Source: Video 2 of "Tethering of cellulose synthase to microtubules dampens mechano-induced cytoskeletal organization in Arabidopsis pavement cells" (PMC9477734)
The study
The authors image the epidermis of Arabidopsis seedling cotyledons live. They follow cellulose synthase complexes (CSCs), which make cellulose at the plasma membrane, together with cortical microtubules, during early pavement cell development and under genetic, drug and mechanical perturbations.

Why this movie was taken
It belongs to the basic description of CSC behaviour over development, at the earliest stage, directly after the cotyledon is dissected from the seed coat (0 h). No drug or mutant is indicated. One cell is shown, outlined in yellow, in three panels: microtubules (magenta, mCHERRY-TUA5), CSCs (green, GFP-CESA3) and the merge. For such recordings the methods describe spinning disk confocal stacks (5-20 planes, 0.3 µm steps) projected at the cell surface, with background reduced; the exact processing of this movie is not stated. There are 16 frames, 1 min apart, with a printed clock from 0 to 15 min. Scale bar 10 µm.

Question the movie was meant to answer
How are CSCs distributed and how do they move at this stage, and how does this relate to the microtubules?

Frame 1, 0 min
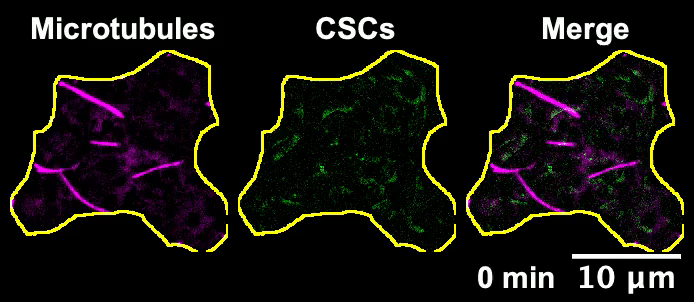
This young cotyledon epidermal cell, just freed from the seed coat, has only the beginnings of a cortical microtubule array. In growing plant cells, CSCs reach the plasma membrane in Golgi-derived vesicles, and cellulose polymerization itself pushes them along at a few hundred nanometres per minute. Cortical microtubules mark delivery sites and act as tracks through linkers such as CSI1, so their pattern normally sets how wall fibrils are laid down and where the wall resists turgor. The recording asks whether that coupling already operates in a cell that has shallow lobes and indentations but is only starting to become a pavement cell.

mCHERRY-TUA5 marks only about five separate microtubules or small bundles, with no shared orientation and long stretches of cortex bare between them; hypocotyl cells of imbibed dormant seeds likewise start with few, unoriented bundles (PMC7191766). The thickest, running inward from one corner, is probably a bundle; another splits at an angle, either a branch or a crossing. The hazy tubulin signal, probably unpolymerized subunits, fills cytoplasm between round dark compartments. GFP-CESA3 is weak, and some of its curved streaks follow the rims of these compartments, probably vacuoles, so much of it may be Golgi, vesicles or other cytoplasmic signal rather than CSCs in the membrane. No rows of GFP-CESA3 trace the filaments. One frame cannot show whether any of it moves.

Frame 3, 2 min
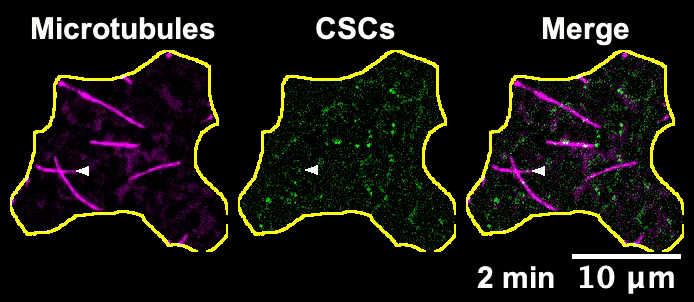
The microtubules are assembling and disassembling within a minute, and one of them regrows through the position of a CSC. The short central microtubule holds one end fixed and extends from the other by about 0.9 µm each minute, and the corner bundle's inner tip advances at a similar pace. The bundle thins near its corner, probably because one member is shortening there. The filament that split at 0 min lost its inner extension at 1 min and had regrown by 2 min, as expected of dynamic instability. The curved filament now projects past it, so the earlier split is now a crossing.

The arrowhead, present from 1 min, points to a faint GFP-CESA3 punctum, probably a CSC the authors follow. It lay on bare cortex at 1 min, about 0.6 µm from the nearest microtubule, and at 2 min the regrown filament end overlies it. The GFP-CESA3 streaks fade but some arcs remain at 2 min, while more discrete puncta stand out; a slight focus shift toward the membrane, new delivery or rising background noise could each contribute. A few puncta lie on the central and curved microtubules, but most occupy bare cortex, about as expected if they ignored the filaments.

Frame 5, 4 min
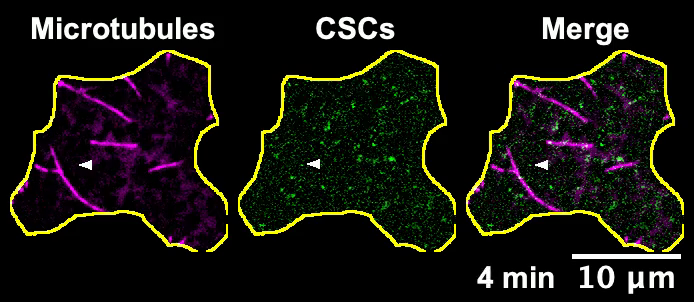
The microtubule array is turning over quickly and unevenly, while the CSCs show no matching change. The corner bundle and the filament beside the deep indentation each lost about 2 µm from their inner ends by 3 min. The bundle then regrew by about 0.8 µm, but the other filament paused. That contrast fits rapid catastrophe, rescue and pausing at individual ends. Meanwhile a microtubule grew inward from the upper edge, and the central one stopped elongating.

The crossing filament withdrew to the crossover and now has a gap just outside it. Katanin severing is possible, but local depolymerization would look the same.

The marked CSC appears to leave the crossing filament rather than follow it: its arrowhead moves away at a steep angle to the filament, at about 0.3 µm/min, a typical CSC speed, and by 4 min it lies on cortex roughly 1 µm from the nearest microtubule. The punctum is faint at 3 and 4 min, so this rests largely on the authors' marking. Because the filament shrank back within a minute, the brief overlap is a weak test of capture. Other GFP-CESA3 puncta remain scattered over bare cortex, neither vacating the lost tracks nor lining the new one.

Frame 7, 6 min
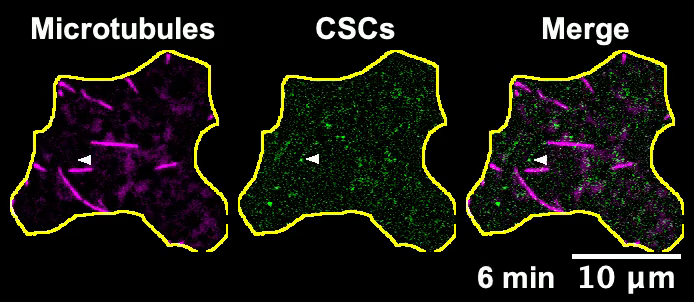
One CSC can now be followed across cortex with no microtubule beneath it, so it does not need a track at that moment. At 5 and 6 min a punctum sits clearly at the arrowhead's tip, which supports the idea that the arrowhead follows a CSC. It continues at about 0.25 µm/min, a speed that fits propulsion by cellulose synthesis. In other Arabidopsis seedlings, CSCs move equally fast on and off microtubules (PMC6161165), so the pace alone does not reveal guidance.

Microtubules meanwhile turn over around it. The crossing filament bridged its earlier gap and regrew through the crossover by 5 min. By 6 min its inner part was detached, its inner end about 1.6 µm further in and its other end clear of the crossover. Severing there, perhaps by katanin, followed by treadmilling would explain this. The curved filament's outer end has also shrunk back, abolishing the crossing. The corner bundle broke into pieces at 5 min and partly rejoined, while the central microtubule barely changed.

The tracked CSC passes slightly less than 1 µm from the detached microtubule without joining it. Faint CSC streaks near the cell edge beyond it also lie on bare cortex.

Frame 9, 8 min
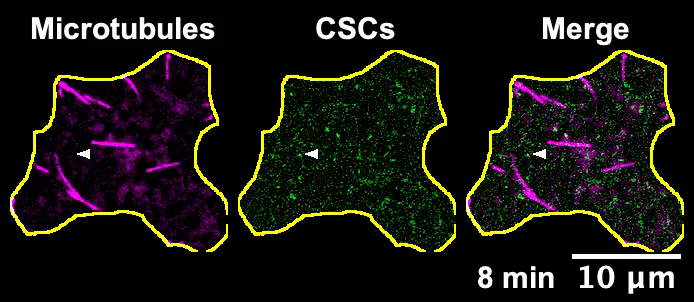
The tracked CSC keeps moving after the nearest microtubule disappears, which strengthens the case that it does not depend on a track. The detached microtubule about 1 µm away was completely gone by 7 min, as expected when a severed fragment loses more tubulin than it adds. The arrowhead still advanced about 0.5 µm over the two minutes across bare cortex, with a faint punctum at its tip. This roughly unchanged pace suggests that cellulose synthesis is probably still driving the complex.

The array is gaining and losing polymer at different ends. The lobe-tip microtubule grew about 0.7 µm/min, and the curved filament's free end extended without reaching the CSC. The central and cell-edge filaments grew by 7 min, then shrank by 8 min. The corner bundle has rejoined as two offset strands, probably separate microtubules overlapping, while the thickening of the curved filament may also be bundling. CSC puncta remain scattered and line none of these regrown segments.

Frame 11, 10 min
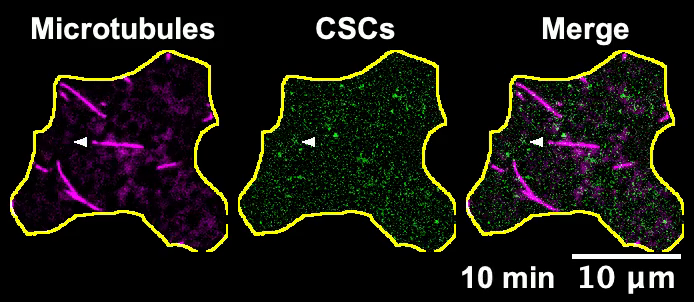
The marked CSC can no longer be followed with confidence, so whether it ignores the nearby central microtubule is not tested. The arrowhead moved about 1.1 µm across bare cortex, passing beyond the free end of that filament at a steep angle to it and never closer than roughly 1.2 µm, probably too far for a linker to capture the complex. Its pace, about 0.6 µm/min, is roughly twice that of the preceding minutes, and its punctum no longer stands out from the noise at 9 or 10 min. The jump may therefore be uncertain marking rather than faster synthesis.

The corner strands prove to be independent microtubules: one grew about 2 µm inward while its neighbour depolymerized to a speck. The lobe-tip and upper-edge filaments shrank almost to the cell edge. The filament beside the indentation grew, then lost about 1.7 µm. A short edge filament reached the curved one at 9 min and had retracted by 10 min, perhaps through catastrophe at a steep encounter, as in other cotyledon epidermal cells, where most catastrophes follow such encounters (PMC4715342).

GFP-CESA3 puncta still do not line the growing strand.

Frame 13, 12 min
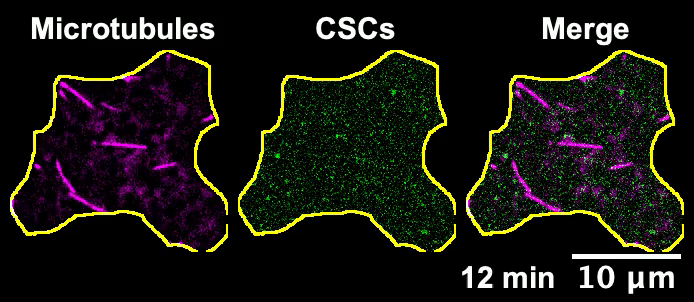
The array keeps remodelling end by end, with only a handful of microtubules present. The long corner microtubule lost about 1.5 µm from its inner end by 11 min, then paused. The speck left by its depolymerizing neighbour regrew to roughly 1.5 µm over the same minute, probably by rescue, though new nucleation there is possible. The central microtubule lost about 0.9 µm from its outer end by 12 min, leaving a detached speck, while its inner end advanced slightly; that outer end had held its place until 11 min, so its release was sudden. The curved filament's free end grew, then retracted. Its thickened part has resolved into two offset strands, which supports the earlier guess of overlapping microtubules.

The arrowhead is gone from 11 min, so the followed CSC's track ends. It may have left the membrane, bleached or slipped out of focus, or the authors simply stopped marking it. Much of the fine GFP-CESA3 speckle is now probably background noise, because the signal has lost most of the structure it had at the start while its background brightened. The few brighter puncta, possibly Golgi or vesicles, form no rows along the regrown segment. This interval adds little about CSC distribution and nothing about their motion.

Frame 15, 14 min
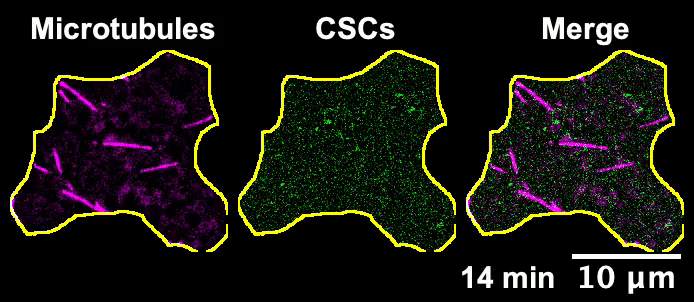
Most visible microtubules are now growing, while one loses its middle, so the array is gaining polymer without settling on an orientation. The filament beside the indentation lengthened inward by about 0.6 µm/min. A microtubule entering from the lobe flanking that indentation, a different one from the lobe-tip filament that grew and shrank earlier, lengthened by about 0.9 µm/min; the short edge filament also regrew. By contrast, the upper-edge filament made a brief inward excursion at 13 min and was back at the cell edge at 14 min, when a faint microtubule near the corner bundle also shrank to a speck.

The two overlapping strands now behave independently. The lower one extended slightly past the curved filament at 13 min; a minute later the curved one had a gap of about 1 µm, leaving a stub at the overlap while its free end grew. Katanin severing, with depolymerization from the new end, is plausible, but local loss would look the same.

GFP-CESA3 forms no rows along the growing segments, though little of its fine speckle now rises above noise. Brighter clusters that change place between minutes are probably Golgi or vesicles, so CSC motion remains unresolved here.

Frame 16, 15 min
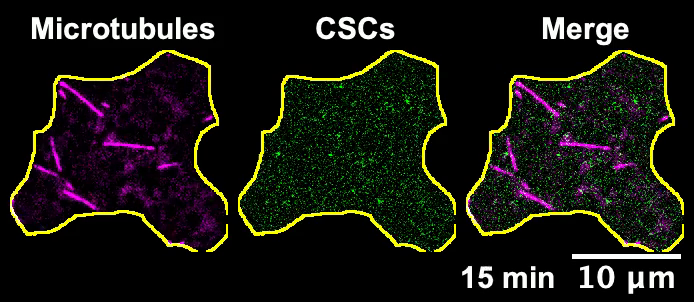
The microtubules again exchange growth and loss, and the two nearly balance: total filament length hardly changes in this last minute. The microtubule from the lobe flanking the indentation shrank to a stub, losing about 2 µm, and the filament beside the indentation lost about 1.6 µm from its inner end, both consistent with catastrophe. Meanwhile the corner microtubule grew inward by about 0.8 µm as its short neighbour shortened. The curved filament's free end added about 1.2 µm, but its gap persists, and the lower strand withdrew from the cell edge. The short edge filament extended by about 1.3 µm into that gap and faintly approaches the stub, perhaps because the filament it met at 9 min is now missing there.

GFP-CESA3 shows no rows along growing or vacated tracks, though its fine speckle is now mostly noise. Over 15 minutes, the array stays sparse and unoriented, and one faint, marked CSC appears to move across bare cortex. This fits movement that does not require a microtubule, but with so few filaments it cannot show that guidance is absent when a CSC and a microtubule do meet.

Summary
In growing plant cells, cellulose synthesis propels CSCs through the plasma membrane, and cortical microtubules usually guide where CSCs are delivered and how they travel. In this cell, directly after dissection, the cortex holds about five to ten separate microtubules or small bundles with no common orientation. Their ends shift by about 0.5–2 µm per minute throughout. One filament retracted, regrew, detached and vanished between 1 and 7 min. The corner bundle broke up at 5 min and separated into independently behaving strands by 10 min. The curved filament gained a lasting gap at 14 min. Total filament length fluctuated between about 22 and 30 µm without a trend, so rapid turnover neither built nor ordered the array.

GFP-CESA3 appeared first as curved streaks, some along the rims of round dark compartments, then as scattered puncta. It formed no rows along stable, growing or vacated microtubules; from about 11 min its fine speckle is mostly noise. One arrowhead-marked CSC apparently moved at about 0.24 µm/min from 1 to 8 min, mostly across bare cortex.

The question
The movie answers partly. Distribution: GFP-CESA3 is scattered, and pooled over the movie it is only about 4% brighter on filaments than 1–2.5 µm away, whereas the same comparison in the densely arrayed cell of Supplementary Video 1 gives roughly 30%. Some of this signal, especially at 0–1 min, is probably Golgi, vesicles or cytoplasm rather than membrane CSCs. Motion: the arrowhead's advance, with a punctum at its tip that is weak at 1–4 min and clearer at 5–8 min, supports movement without a track. A regrown filament overlapped it at 2 min, yet it left at a steep angle, and it kept going after the nearest filament vanished at 7 min. At 9 and 10 min the punctum is lost in noise. This is one faint particle sampled once a minute, and elsewhere CSCs move without microtubules at near-normal speed (PMC6161165). Sparse microtubules alone would leave most CSCs off-track, so the movie cannot show whether guidance is absent when a CSC meets a microtubule.

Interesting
Steady microtubule growth here is about 0.6–1.2 µm/min, far slower than the 7.4 µm/min reported for plus ends in older cotyledon cells (PMC5443160). Limited tubulin or assembly factors could explain both slow growth and a sparse array; few unoriented bundles also appear in imbibed dormant seeds, where tubulin expression is low (PMC7191766). My confidence is low to moderate, because one-minute sampling can hide cycles of fast growth and collapse. Imaging every few seconds with an EB1 marker would test it.

The central microtubule's inner end advanced about 3.4 µm over the movie, while its outer end held still until 11 min and then lost about 0.9 µm in a minute, leaving a speck. This looks less like steady treadmilling than a fixed end that was suddenly released, perhaps by severing. I am moderately sure of the sequence, not the cause; labelled katanin and photobleached marks on tubulin would test it.

Gaps also opened at or near a crossover (4 and 6 min) and an overlap (14 min), and one detached piece disappeared. Katanin severing could be clearing misaligned microtubules, keeping the array sparse. My confidence is low, since local depolymerization looks the same; faster imaging in a *katanin* mutant would distinguish them.

